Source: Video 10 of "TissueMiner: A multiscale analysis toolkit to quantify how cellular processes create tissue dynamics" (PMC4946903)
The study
The authors built software that stores and analyses segmented, tracked epithelial cells from long time-lapse movies. They demonstrate it on the developing Drosophila pupal wing, comparing cell behaviour in vein and inter-vein regions.

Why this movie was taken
It shows the tool that maps cell divisions onto the tissue. The wing epithelium expresses the knock-in Ecad::GFP (grey), imaged live at 25°C; no mutant or drug treatment is mentioned for this movie. It is a single panel with a computed overlay. Each division is given a unit-length axis along the line joining the centres of the two new daughter cells. These axes are summed within squares of a grid (33 x 33 µm in the matching figure), averaged over time and drawn as bars. The caption does not give the bar colour, time window or grid size for the movie itself. The printed clock is in hours after puparium formation (hAPF), from 15.1 to 31.9 over 200 frames, about 5 min per frame. No scale bar is visible in the first or last frame.

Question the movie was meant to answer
When and where do cells divide in the wing, and along which axis, if any, are the divisions oriented?

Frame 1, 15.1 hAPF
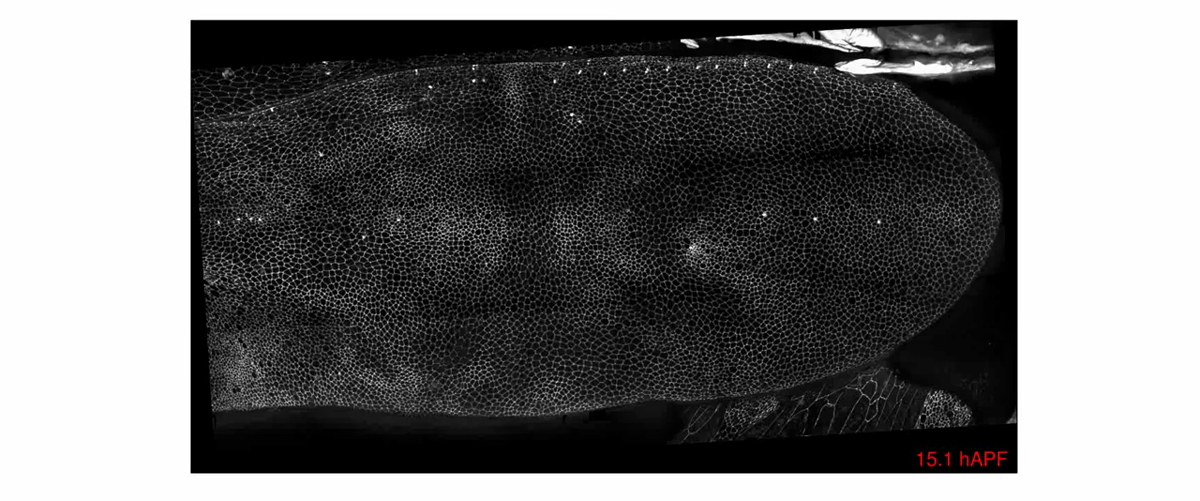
The pupal wing is an epithelial sheet whose cells are held together by belts of E-cadherin near their apical surface, so Ecad::GFP outlines every cell. At this stage the future hinge is still broad and fills nearly the proximal half of the visible sheet; the blade is the distal half, ending at the tip. Compact bright spots, probably sensory organ cells rich in E-cadherin, line the anterior margin, and three more sit in a row in the distal blade, where the sensilla of vein L3 form. A bright cluster of small cells just proximal and posterior to that row is probably where the anterior crossvein sensillum forms.

To divide, a cell rounds up at its apical surface, splits, and builds a new junction between its daughters. The line joining the daughters is the axis being mapped. In other studies, wing cells run a roughly synchronous final cycle between 12 and 24 hAPF (PMC5155522). Over the same hours the hinge contracts and pulls on a blade anchored at its margin by extracellular matrix, stretching it along the proximal-distal axis (PMC4574473). The movie asks whether divisions follow that axis.

At 15.1 hAPF the sheet is still broad, and its cells form a continuous mosaic of mostly compact, irregular polygons, crowded in the posterior corner of the hinge. A few larger, rounder outlines among smaller neighbours may be cells entering mitosis, though one frame cannot prove it. No division bars are drawn yet, so no orientation can be read.

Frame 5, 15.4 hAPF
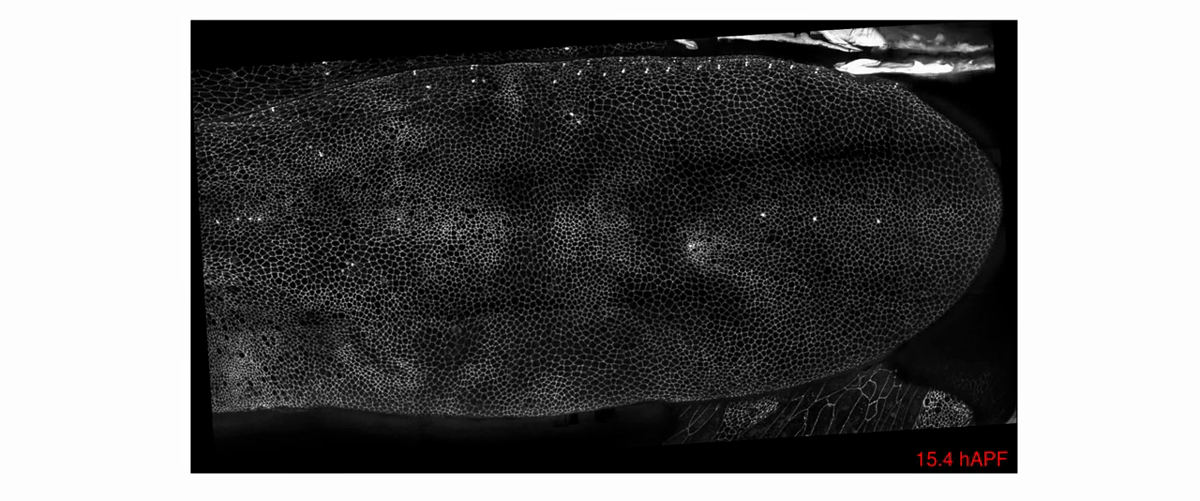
The blade is still in its dividing phase, with little change in overall shape over these roughly 20 minutes. Around the L3 sensilla, scattered cells have large, round apical outlines among smaller polygons, and the set of rounded cells changes within minutes. One beside the most proximal of the three spots stays large for about 15 minutes and is no longer distinct by 15.4 hAPF. This supports the earlier reading that they are cells swelling apically for mitosis, although I cannot resolve a new daughter junction, and no division bars are drawn yet.

Tissue-scale stretching is not yet detectable: the margin holds its contour and the L3 sensilla keep their spacing. Any hinge pull is still too slow or weak to show here.

Within the hinge, one bright spot moves steadily posteriorly while neighbouring cells stay put. It is therefore not carried by tissue flow, and is perhaps a migrating blood cell or loose debris rather than an epithelial cell.

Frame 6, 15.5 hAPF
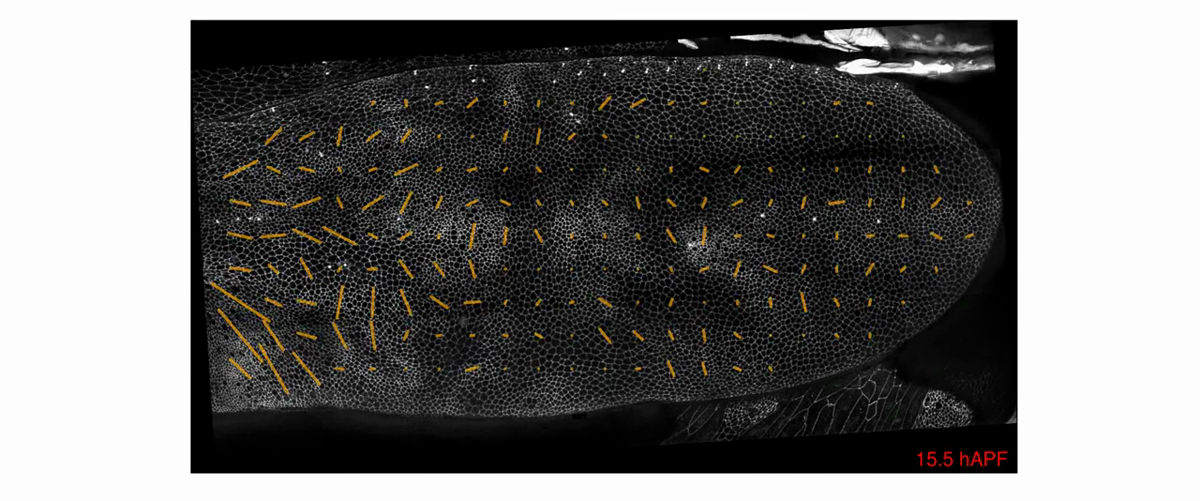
Divisions are already widespread in both hinge and blade, and the strong net axes belong to the hinge. They appear everywhere at once while cells and contour barely change, because each map pools roughly 50 minutes of divisions and this is the first complete pool, not a sudden burst of mitosis.

The strongest common orientation is in the crowded posterior corner of the hinge, where daughters separate obliquely, from proximal-anterior to distal-posterior. Large, round outlines stand out there among tiny neighbours, consistent with mitotic swelling, and dense packing also puts more potential dividers in each square. Just distal to it, several hinge axes run anterior-posterior, while others more anteriorly lie nearer proximal-distal, so the rest of the hinge has no net direction. In the blade, net axes are short and mixed. Divided cells are nevertheless scattered through much of it in lineage tracking of the same wing, so some of that shortness reflects axes that cancel rather than an absence of division.

The wing therefore shows no single division axis yet. Local cell shape or tension may orient these early divisions, since mitoses often follow a cell's long axis in other epithelia.

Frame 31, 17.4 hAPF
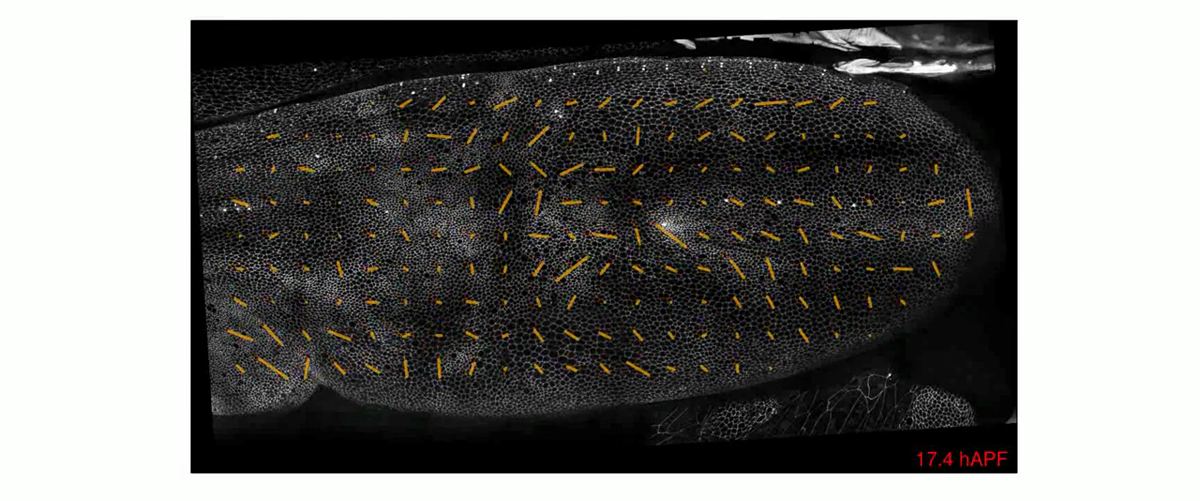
Division has run ahead in the hinge and is now gathering in the blade. The posterior hinge corner keeps its strong oblique orientation until about 16.5 hAPF, then weakens. Axes in the distal hinge and at its border with the blade strengthen around 15.8-16.5 hAPF, many near anterior-posterior, then shorten, while others lengthen within the blade. Hinge cells are visibly smaller, as expected from division without matching growth, although apical contraction could contribute. Lineage tracking of the same wing agrees: roughly three quarters of the hinge area that will come from divided cells already does, against under half in the proximal blade.

Blade divisions still share no single axis: those near the posterior margin are mostly oblique, from proximal-anterior to distal-posterior, whereas those beneath the distal anterior margin lie closer to proximal-distal.

Tissue-scale stretching is now detectable. The L3 sensilla drift toward the hinge while the wing tip barely moves, so the tissue between the last sensillum and the tip is nearly a fifth longer, and a cleft deepens in the posterior hinge margin, setting off a proximal lobe. Hinge contraction against an anchored tip probably drives this. Blade cells in the same wing already elongate along proximal-distal, so cell shape is aligning before division does.

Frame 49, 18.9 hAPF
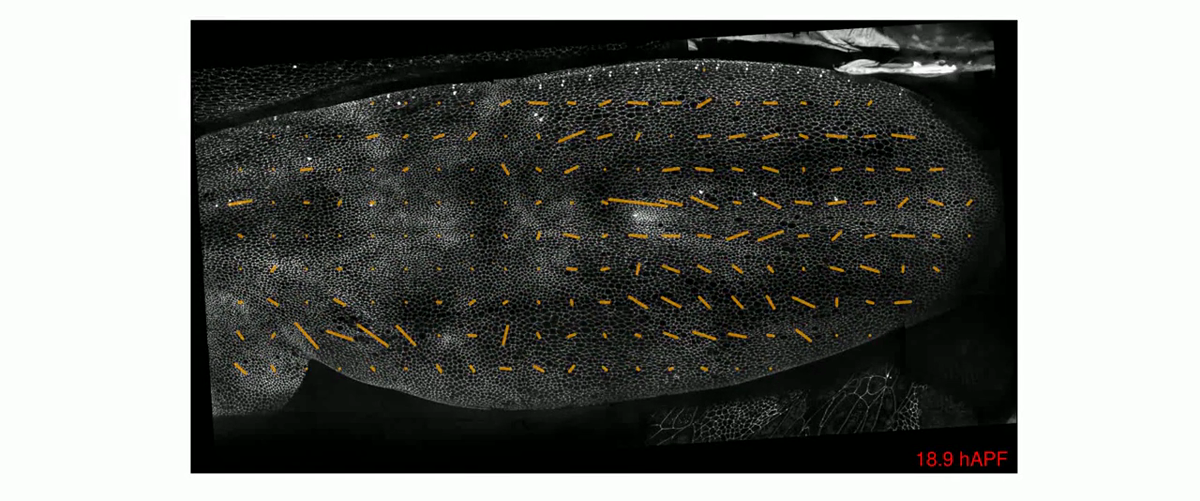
The wing's remaining divisions now lie mostly in the blade and are gaining a common axis. Net axes across the central hinge shrink almost to dots. There, the large, round cells scattered among small neighbours at 17.4 hAPF give way to a more uniform mosaic of small cells, strengthening the case that most hinge cells have finished this round. An exception is the posterior hinge just distal to the cleft, where divisions become strongly oblique.

Anterior to and around the L3 sensilla, blade axes turn progressively toward proximal-distal. Near the distal posterior margin they stay oblique until about 18.5 hAPF and then begin to turn too, though some still cross the margin rather than paralleling it, so local cues may differ.

The sensilla keep drifting toward the hinge while the tip stays nearly fixed. The hinge narrows as its cleft deepens, but the blade lengthens with hardly any narrowing. Hinge-generated tension may be biasing spindle orientation, directly or through cell shape: blade cells in the same wing are now strongly elongated along proximal-distal. Their neighbour exchanges run anterior-posterior instead, against the stretch, which in other wings was taken as active behaviour rather than a response to pull (PMC4574473). This movie shows only the coincidence of stretch and alignment.

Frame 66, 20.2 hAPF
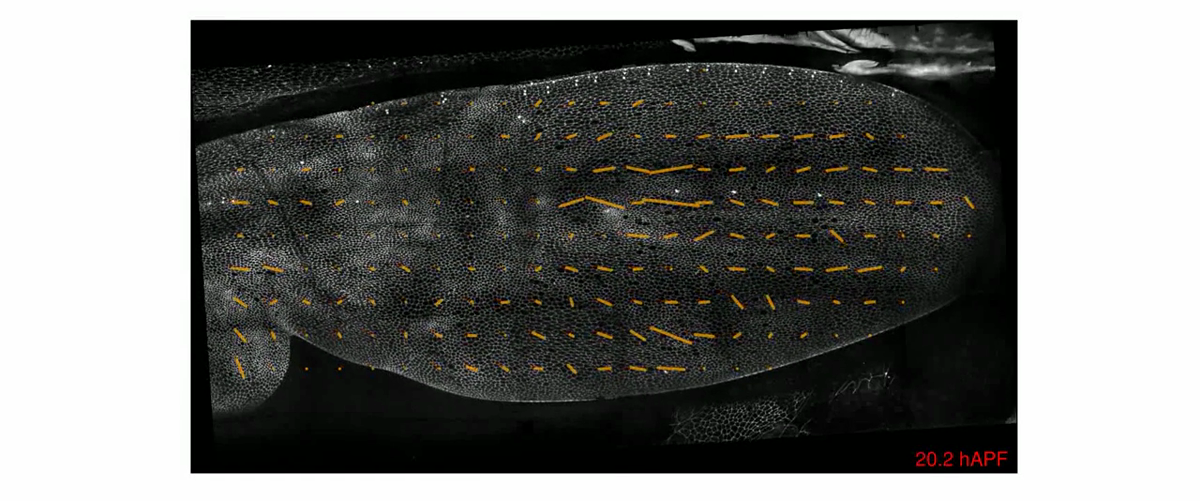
The blade's divisions now share a mostly proximal-distal axis. This alignment becomes clearest at about 19.3-19.8 hAPF, spanning the blade from beneath the anterior margin to posterior of the L3 sensilla. Posterior axes turn too: over four fifths of their summed length lies near proximal-distal, against about a third at 17.4 hAPF, which weakens the earlier case for a lasting separate posterior cue. They then shorten while keeping direction, so fewer divisions is likelier than lost alignment.

The longest axes lie along and just anterior to the L3 row, including proximal to its sensilla. In lineage tracking of the same wing, second-generation daughters begin to appear in streaks there, so part of this signal is probably a second division, starting as the first finishes.

The oblique divisions beside the posterior hinge cleft fade by about 20 hAPF, leaving small, tightly packed cells, but modest axes elsewhere in the hinge show that it has not stopped entirely.

The proximal sensilla drift hingeward more than distal ones while the tip barely moves, so the blade elongates with little narrowing. Divisions are thus aligning with the stretch axis, perhaps guided by tension or by cells already elongated along it. Since daughters are placed along the stretch, division may help relax that stress; neighbour exchanges in the same wing still run anterior-posterior and oppose it.

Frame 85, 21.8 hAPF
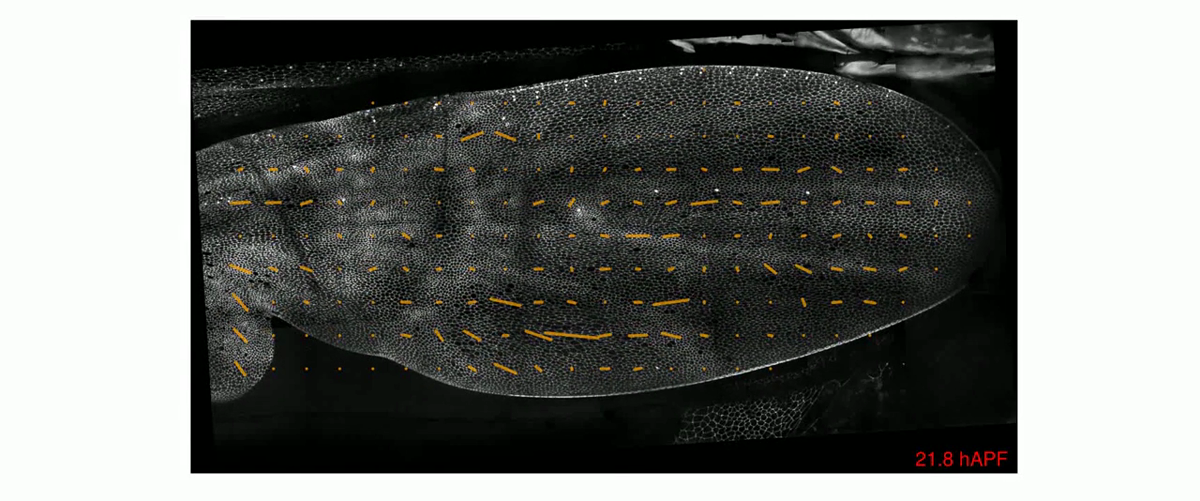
The blade's divisions are dwindling and becoming patchy, and the remaining ones are largely a second round. In the distal anterior blade, net axes shrink almost to dots, while shorter proximal-distal axes persist around the L3 row. The longest now lie in the posterior mid-blade, reaching further hingeward than at 20.2 hAPF by more than the local tissue drifts. Lineage tracking of the same wing shows cells there that had already divided once now dividing again, in streaks spreading toward the hinge. Most align proximal-distal; nearer the hinge they tilt to parallel the margin, suggesting that local shape or tension guides them.

In the hinge's posterior lobe, cells divide obliquely in a pulse strongest around 20.7-21.2 hAPF that then partly subsides.

The sensilla and hinge cleft keep moving hingeward against a nearly fixed tip, and a dark crease sharpens between hinge and blade. This is consistent with hinge contraction folding tissue there. As division declines, stretching must rely on other processes: in the same wing, cell elongation nears its peak and neighbour exchanges pass through zero net direction at about 21.4 hAPF, turning from anterior-posterior toward proximal-distal, much as in other wild-type wings (PMC4574473).

Vein L4 has begun to stand out as a bright line of crowded junctions, before blade division has ended.

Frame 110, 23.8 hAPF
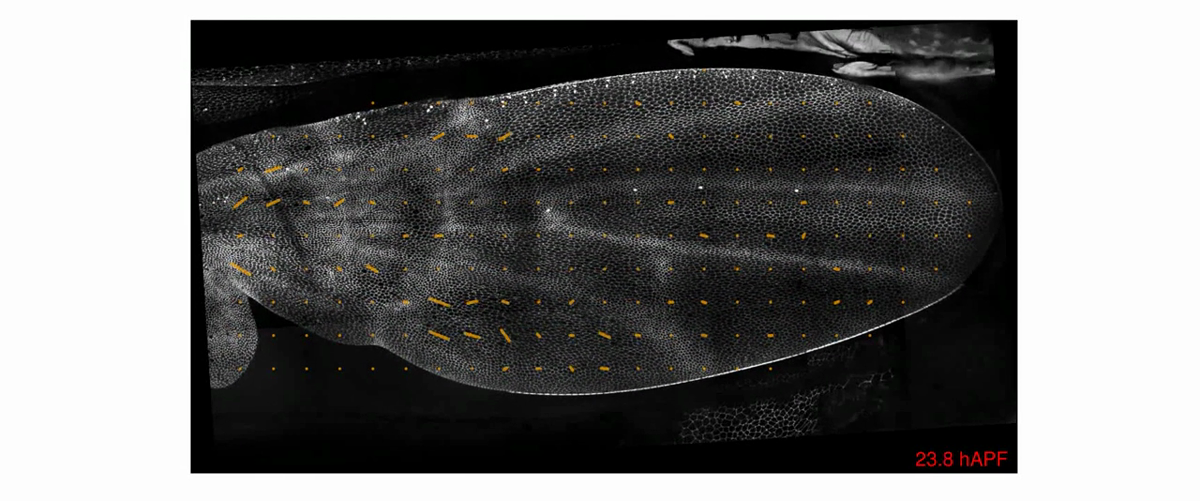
The blade is leaving its dividing phase as its vein pattern sharpens. Net division axes shrink almost to dots across the distal blade. The last coherent group retreats toward the hinge along the posterior edge by more than the local tissue drifts, as the second round of division reaches the proximal posterior blade. Its axes stay tilted nearly parallel to the curving margin, consistent with guidance by local shape or tension. The hinge has a brief proximal-distal pulse around 22.4-22.7 hAPF, while divisions in its posterior lobe fade.

L4 brightens most, L3 more weakly; L2 also emerges, and fainter posterior bands probably mark L5 and the posterior crossvein. Vein cells elsewhere constrict apically, crowding their junctions; higher E-cadherin could add to this.

The proximal L3 sensilla still drift hingeward faster than the distal ones, with the tip nearly fixed. On the posterior margin a second, shallow notch is forming distal to the first cleft, where hinge meets blade. Since division has almost ceased, it contributes little to this elongation. In the same wing, neighbour exchanges now run strongly along proximal-distal while cell elongation has stopped rising, so rearrangement is probably what lengthens the blade.

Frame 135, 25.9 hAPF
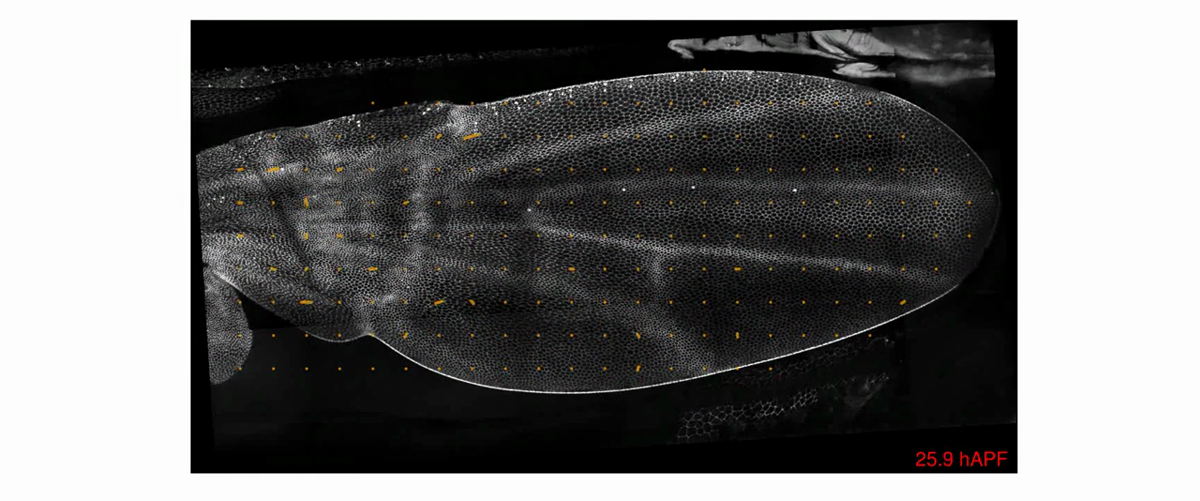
The blade has all but finished dividing, and the vein pattern now dominates it. The posterior-edge group shortens steadily from 23.8 to about 24.9 hAPF and leaves only scattered marks, so its second division round ends near the hinge, close to the 24 hAPF at which wing cells exit the cycle in other work (PMC5155522). Brief axes persist in the hinge and beside the anterior margin where blade meets hinge. They change direction within tens of minutes, as expected if each reflects only one or a few divisions, so they reveal no shared orientation.

Veins L2 to L5 and the posterior crossvein stand out as continuous bands of crowded junctions, consistent with apical constriction of vein cells, possibly with added E-cadherin.

Stretching outlasts division: the isolated sensillum near L4, probably that of the anterior crossvein, drifts hingeward most, the L3 sensilla progressively less, and the tip hardly moves. A bright transverse band at the hinge-blade border sharpens as it shifts hingeward, and the second posterior notch, between a small hinge bulge (probably the alula) and the blade, tightens. Both suggest cell crowding or folding by hinge contraction. In the same wing, neighbour exchanges along proximal-distal are near their strongest while cells become less elongated, so cells are trading neighbours to lengthen the blade and relaxing their shape as they do.

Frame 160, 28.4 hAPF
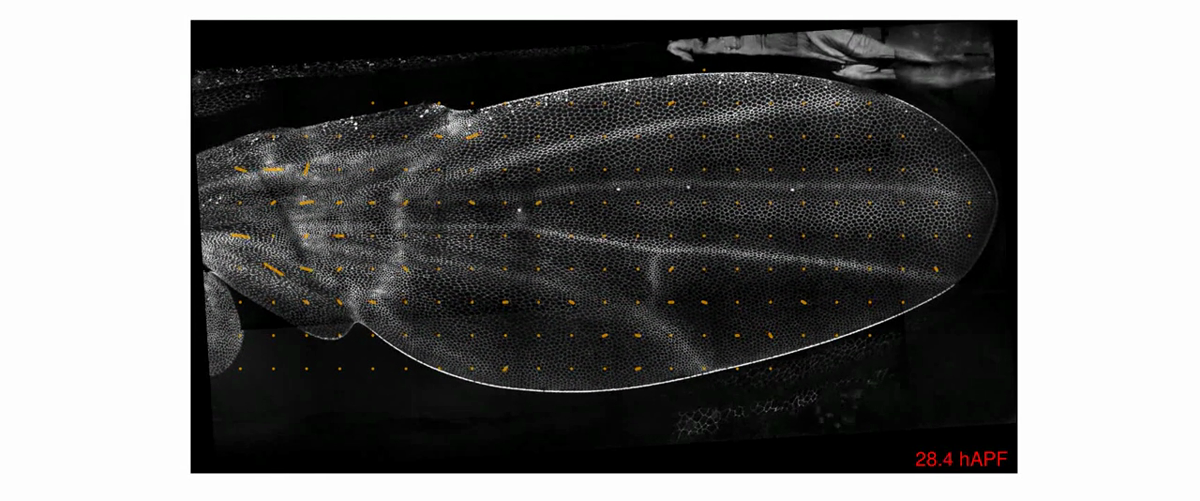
Late division is now concentrated in the hinge, while the blade is almost quiet apart from small scattered marks. In the proximal posterior hinge, net axes strengthen from about 27.1 hAPF and are still present at 28.4, most lying near proximal-distal, with one tilting obliquely at the end. This qualifies my earlier view that late hinge axes share no orientation. The anterior hinge and the hinge-blade junction still show axes that swing direction and fade, as expected from few events. Averaging spreads each event over about an hour, and tracking errors in this crowded, folded tissue could add false divisions.

The hinge keeps drawing the blade proximally: the transverse bright band narrows, sharpens and moves hingeward more than the alula-blade notch or the L4 sensillum, while the L3 sensilla move less and the tip barely shifts. The proximal blade is therefore still lengthening, with very little narrowing. Neighbour exchanges along proximal-distal account for this best: in the same wing they continue but weaken by 28.4 hAPF, while cell elongation keeps falling and so works against lengthening. The vein pattern holds, with L3, L4 and the posterior crossvein remaining distinct.

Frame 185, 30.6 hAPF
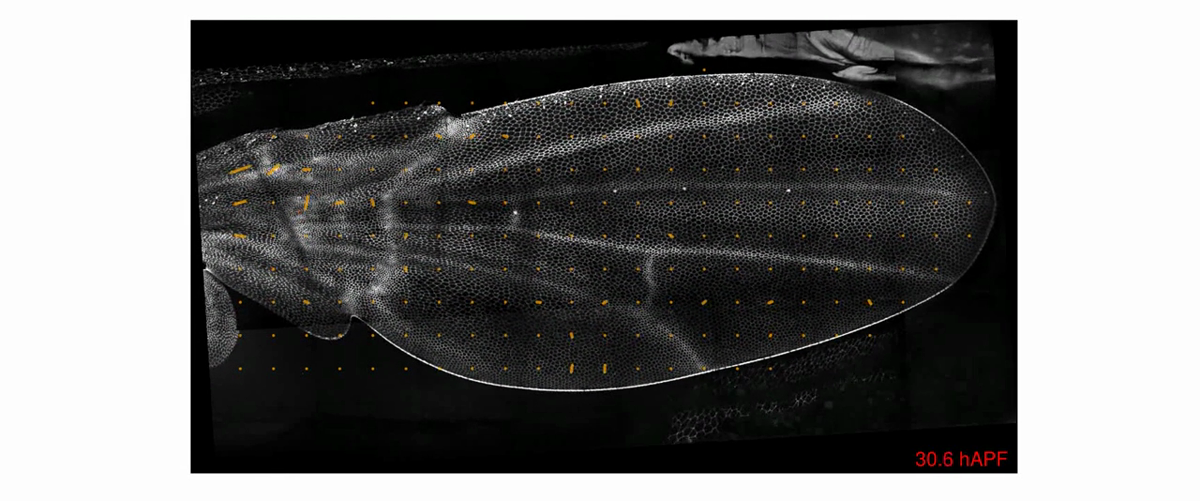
The hinge's late divisions are now winding down unevenly, while the blade stays almost quiet. In the posterior hinge, the mostly proximal-distal and oblique axes hold until about 29.1 hAPF, then shrink nearly to dots by 30.2, so that group was another transient pulse. Beside the central hinge fold, one axis lengthens until about 29.9 while turning from near proximal-distal toward anterior-posterior, then shortens. A swing this large within two hours suggests a few events with differing axes, or false divisions tracked in folded tissue. Anterior hinge axes persist, mostly proximal-distal to oblique.

In the posterior blade, short anterior-posterior axes appear near the margin around 30.2. They probably mark isolated late divisions or tracking errors, too few to indicate a new wave.

Shape change is now subtle. The bright hinge-blade band still moves hingeward more than the notch, and the L3 and L4 sensilla shift only slightly and by similar amounts, so proximal stretching is probably slowing. The vein pattern is unchanged.

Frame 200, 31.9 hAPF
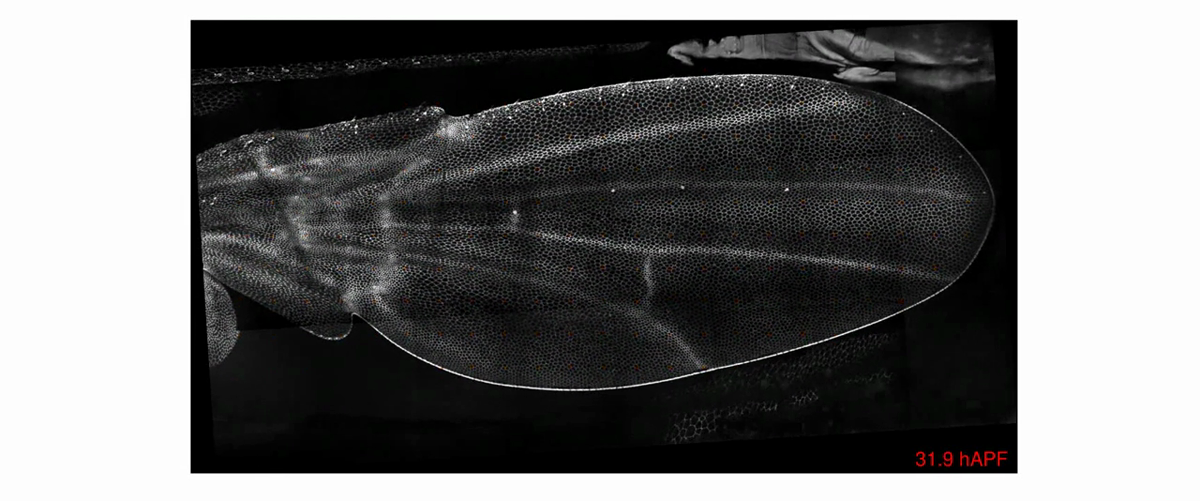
The blade ends the movie essentially post-mitotic, while a few late divisions, or tracking errors, still register in the hinge. The blade's two short anterior-posterior axes near the posterior margin vanish by about 31.0 hAPF without changing length, after lasting just one averaging window. Each is thus what a single division, or one tracking error, would leave, not a new wave. One proximal anterior hinge axis lengthens until 31.5 near proximal-distal, another anterior axis swings round, and the one beside the central fold again lies closer to anterior-posterior, so sporadic hinge events fluctuate rather than dying out. All axes vanish together after 31.5 while the cells look unchanged, because the averaging window has run out of frames; division need not have stopped then.

The L3 sensilla, L4 sensillum, notch and tip barely move, so stretching has nearly ceased, and the posterior crossvein looks slightly narrower, perhaps through continued apical constriction.

Overall, division was most advanced first in the hinge, then filled the blade, then ran a second round along L3 and in the posterior blade that ended toward the hinge. Blade divisions aligned mainly proximal-distal only after stretching and cell elongation along that axis had begun. That order fits tension or cell shape guiding division but does not prove it.

